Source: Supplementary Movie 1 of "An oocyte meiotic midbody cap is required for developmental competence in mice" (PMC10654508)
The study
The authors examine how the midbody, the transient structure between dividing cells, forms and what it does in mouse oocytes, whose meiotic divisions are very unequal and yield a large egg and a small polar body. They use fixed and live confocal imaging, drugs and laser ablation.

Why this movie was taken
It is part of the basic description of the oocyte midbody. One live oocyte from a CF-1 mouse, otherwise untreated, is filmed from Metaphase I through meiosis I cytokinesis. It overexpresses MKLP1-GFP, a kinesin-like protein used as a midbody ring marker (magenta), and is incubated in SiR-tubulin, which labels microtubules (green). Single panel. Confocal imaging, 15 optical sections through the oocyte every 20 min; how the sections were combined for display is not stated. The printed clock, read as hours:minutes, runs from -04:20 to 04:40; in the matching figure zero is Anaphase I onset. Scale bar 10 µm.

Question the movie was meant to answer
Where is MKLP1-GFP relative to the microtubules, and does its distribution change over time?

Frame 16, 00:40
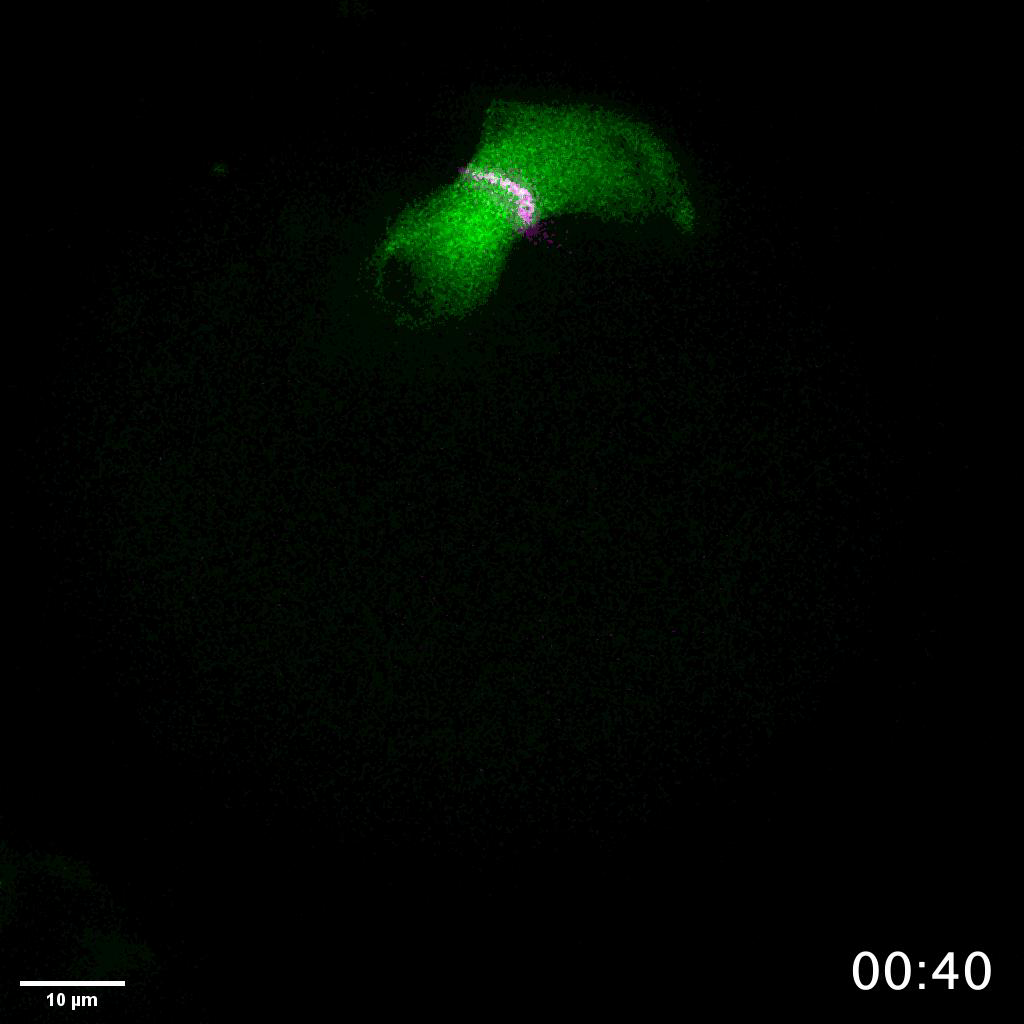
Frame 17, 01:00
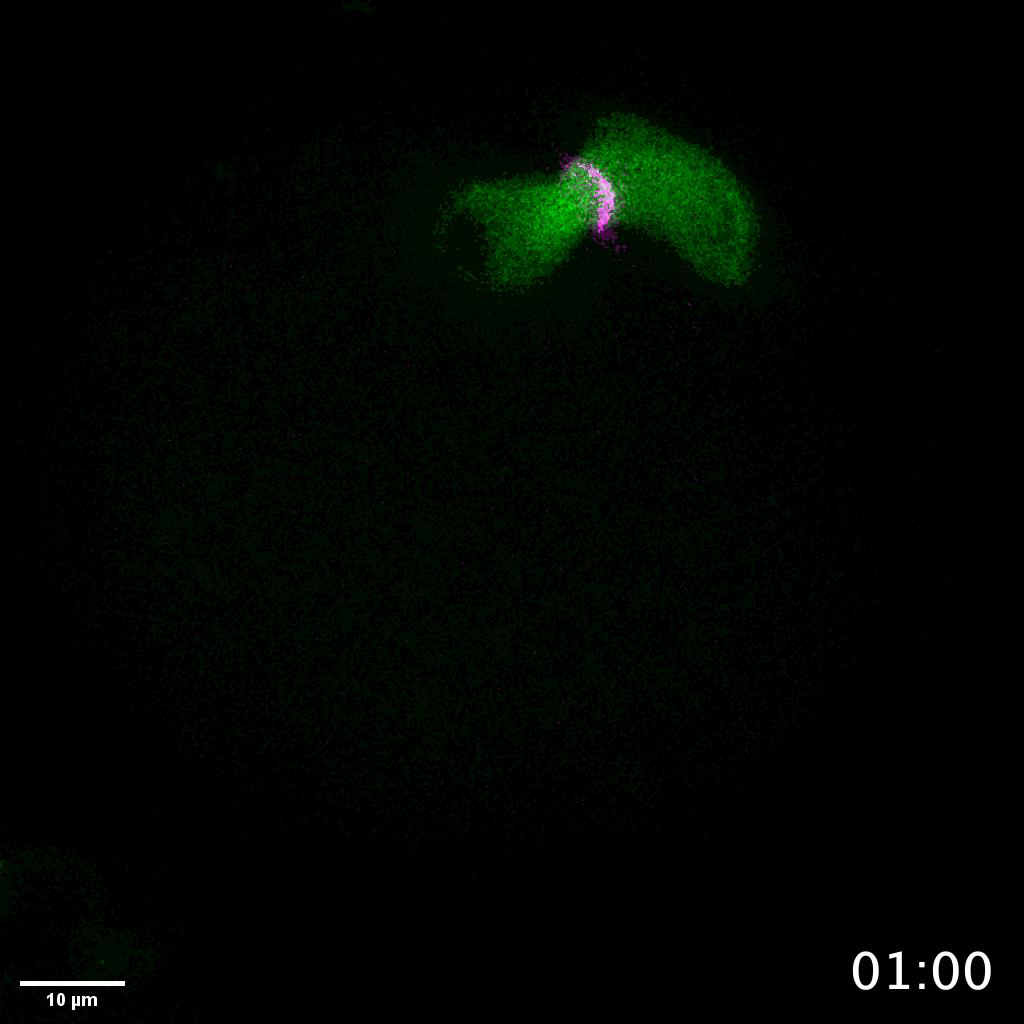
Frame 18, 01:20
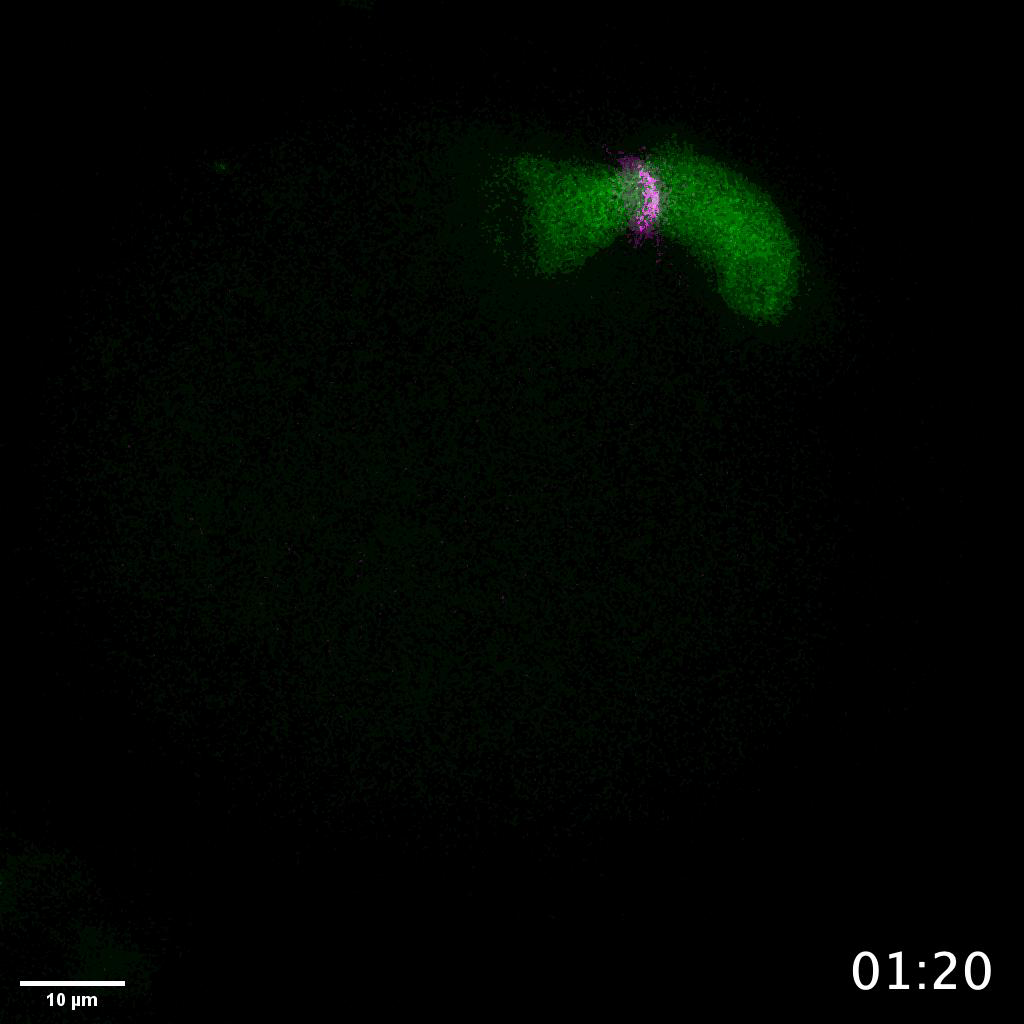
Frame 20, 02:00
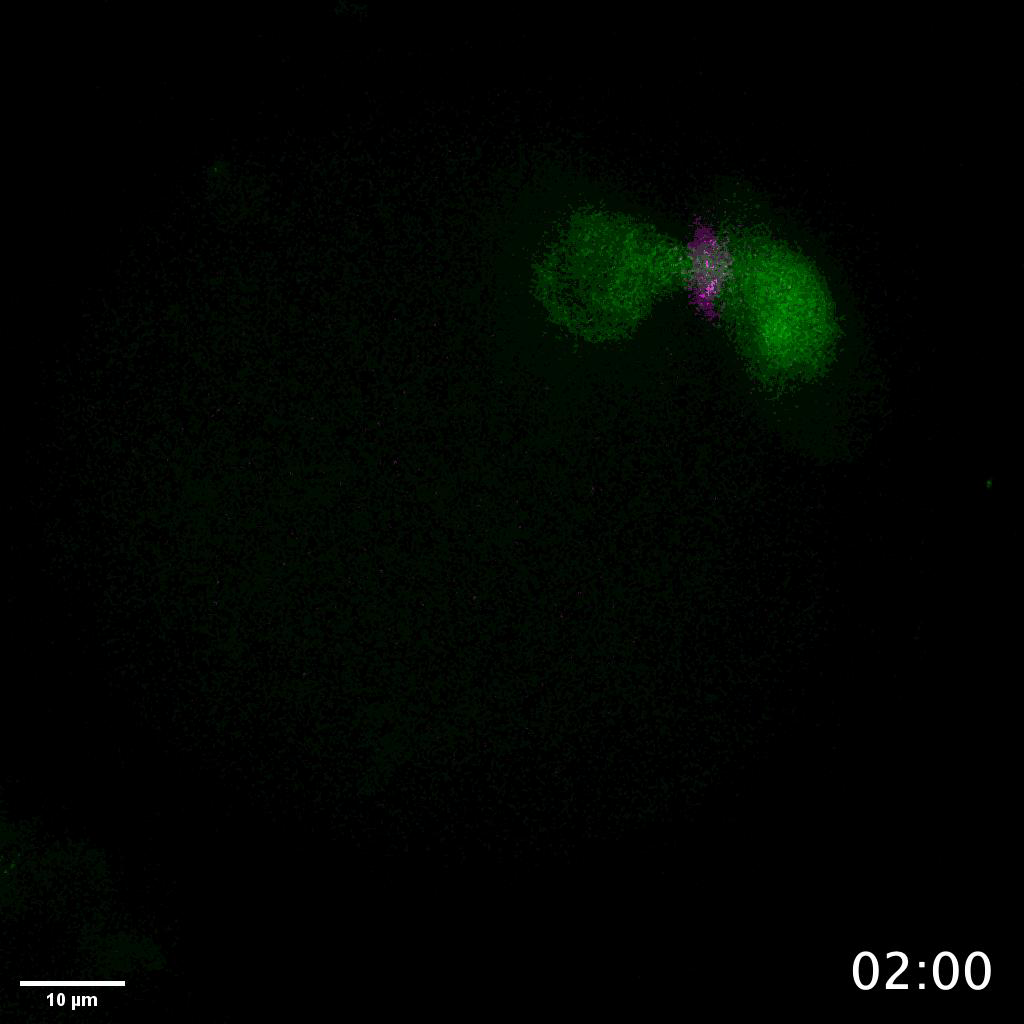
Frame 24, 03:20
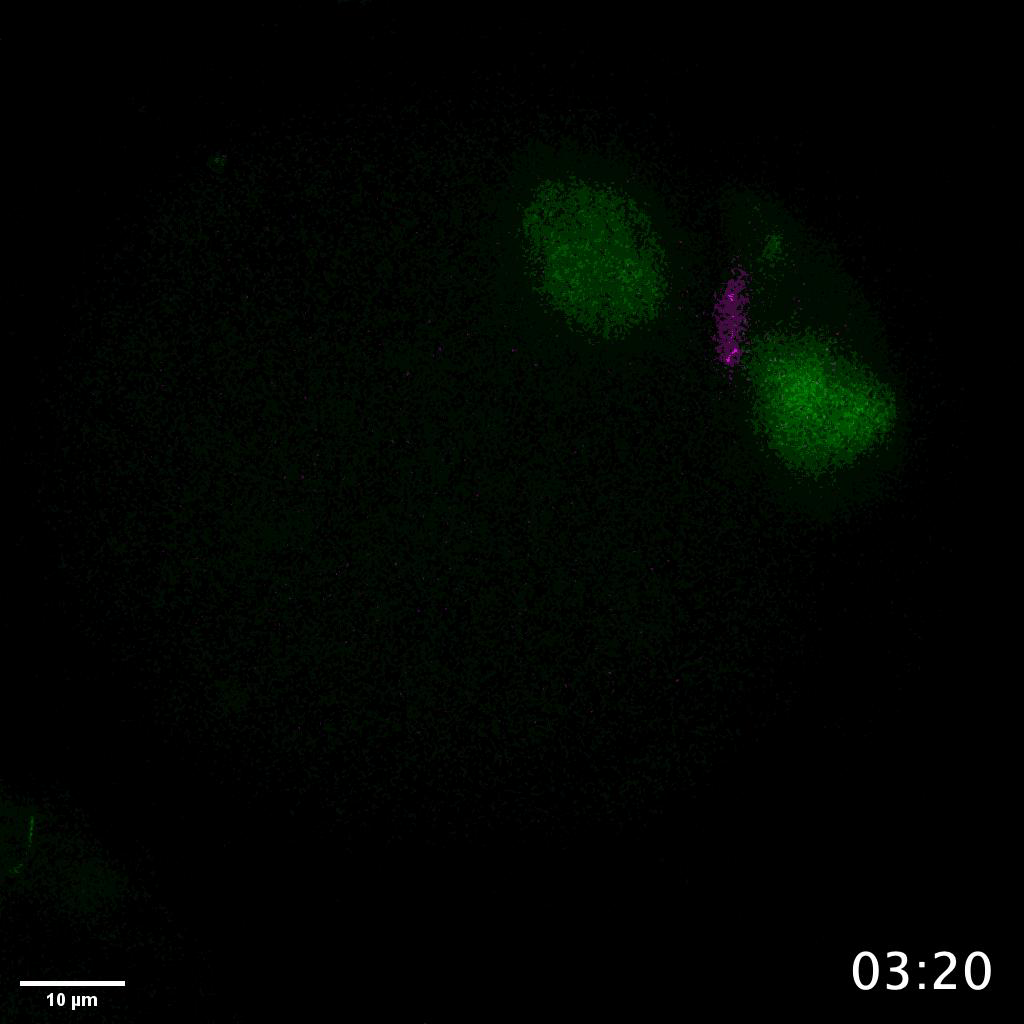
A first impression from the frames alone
Bridge microtubules clear from the egg side before the polar-body side. Seen: the egg-side neck tapers to a fine tip at 02:20 and is gone at 02:40. The polar-body array still touches the band at 02:40 and is clearly separated by 03:20. The egg side stays clear to the end. Established: in many cells bridge microtubules are cut first on one side of the midbody. Inference: a consistent egg-first order would detach the midbody from the egg and favour its inheritance by the polar body. It could come from unequal severing enzymes or from the egg's array withdrawing as it rebuilds its spindle.

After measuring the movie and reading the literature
Egg-side bridge microtubules thin out first
In the one mouse egg filmed here, the microtubules joining the egg to the midbody fade to near background within about an hour while the polar body's microtubules stay beside the midbody; whether the egg side was cut first is not shown, and a reviewer of the paper had already made the same point.

What could not be tested comes first: the paper's files hold one tubulin time course through this stage, sampled every 20 minutes, with no membrane or severing label. Everything below about timing rests on one oocyte.

When a mouse oocyte throws off its polar body, a bridge packed with microtubules links the two cells through the midbody. The first reader saw the egg side of the bridge empty before the polar-body side, and suggested an egg-first cut that hands the midbody to the polar body.

The egg-side loss is real. At 02:00 the two sides carry equal tubulin beside the MKLP1 band (70 egg, 74 polar body). At 02:40 they read 15 and 49, and at 03:20 6.8 and 28.5, against a background near 4. Bleaching or scaling cannot make a difference within one frame. But the loss is gradual: a residue remains on the bridge axis at 02:40 (z 6.2), and a fainter one at 03:40 cannot be excluded (z 3.6). The polar-body side also falls, by about 60%.

The second half fails. The polar-body side never clears. Tubulin within the band runs into the polar-body array essentially without a dip from 02:40 to 03:40. The array slides sideways and polar-body tubulin later lies over the band again. There is one measured loss, not an order of two.

I favour withdrawal or loss as the egg's array rounds up and moves off to rebuild its spindle, but this is inference. Fixed cells are divided. Of four metaphase II cells viewed, one (Supplementary Fig. 2a) has a strand from the MKLP1 ring to the polar-body array and none to the egg spindle. One (Fig. 2c) keeps a tubulin spot on the egg side with CHMP4B on both sides, read by the authors as arms persisting before abscission. Two cannot be scored. The Fig. 2c late telophase cell also has a long intact egg arm, which gives no support to early egg-side loss.

The inheritance idea has no direct support: the membrane movie and text place the remnant between the cells. In HeLa cells microtubule and membrane cuts are separate events (abstract), so lost tubulin is not abscission.

Nor is the observation new. Fig. 1j prints these frames, and Reviewer 2 wrote that the movie suggests microtubules are cut on the oocyte side, with the polar-body side unclear, perhaps meaning asymmetric abscission. The authors tempered their bilateral claim in reply. What remains is a modest question: how many of the 20 oocytes in this experiment lose the egg-side arm first.

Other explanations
(1) Egg-side microtubules are cut first, in most oocytes, about 20%. For: this oocyte (1 of 1); Supp. Fig. 2a metaphase II cell, labelled post-abscission, has a microtubule strand from the MKLP1 ring to the PB array and none to the egg spindle. Against: Fig. 2c late telophase I cell has a long intact egg-side arm, and its metaphase II cell keeps an egg-side tubulin spot, both with CHMP4B on the two sides; no PB-side cut is seen in the movie. Count of the 4 fixed metaphase II cells viewed with tubulin: 1 agrees (S2a), 1 speaks against complete egg-side loss (2c), 2 cannot be scored at this resolution (S2b, S2c). EB3 being more abundant on the egg side in telophase (paper's Movie 4 description) also gives no sign of an early weaker egg arm, though it is an earlier stage.
(2) Detection or display: a thin egg-side bundle persists but is too dim or outside the displayed plane(s), about 20%; overlaps with the best explanation. For: 15 sections across the oocyte, cap visible in only one z-slice by the authors' own account; residues at 02:40 and possibly 03:40. Against: MKLP1 band and both arrays stay in view throughout.
(3) Bleaching or display scaling: rejected as the cause of the difference, since both sides are compared in the same frame; it may contribute to the shared decline.
Inheritance by the PB: no direct support; Movie 2 and the paper place the remnant between the two cells.

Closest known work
Nearest: PMC10654508 (the source, opened), whose peer review file states the same observation and the same asymmetric-abscission reading. What is left as new is only the measurement: the times, the 02:40 residue, and that the PB side does not clear in this one oocyte. PMC10602078 (preprint, opened at passages): same cautious wording on persisting arms. PMC13689505 (review, opened at passages): cap, and remnant between egg and PB; no side order in the passages returned. PMC7760350 (ascidian, opened at passages): suggests the PB1 midbody remnant stays with the egg, the opposite inheritance in another animal. Abstract only: PMC6174351 (one-sided abscission gives the midbody to the opposite daughter); PMC10908825 (microtubule cut and membrane cut are separate events in HeLa); PMC6983721 (consistent midbody inheritance in early C. elegans divisions).

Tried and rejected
Bleaching, gain and saturation as causes of the side difference: rejected. Complete egg-side loss at 02:40: rejected. PB-side clearing by 03:20: rejected. Replication in Movies 2, 3 and 4: no tubulin time course at this stage. Movies 5 and 6 not opened (fixed reconstructions of translation). Eight title-and-abstract searches found no report of side order in mouse oocytes outside the source's review file; this is weak evidence of absence.

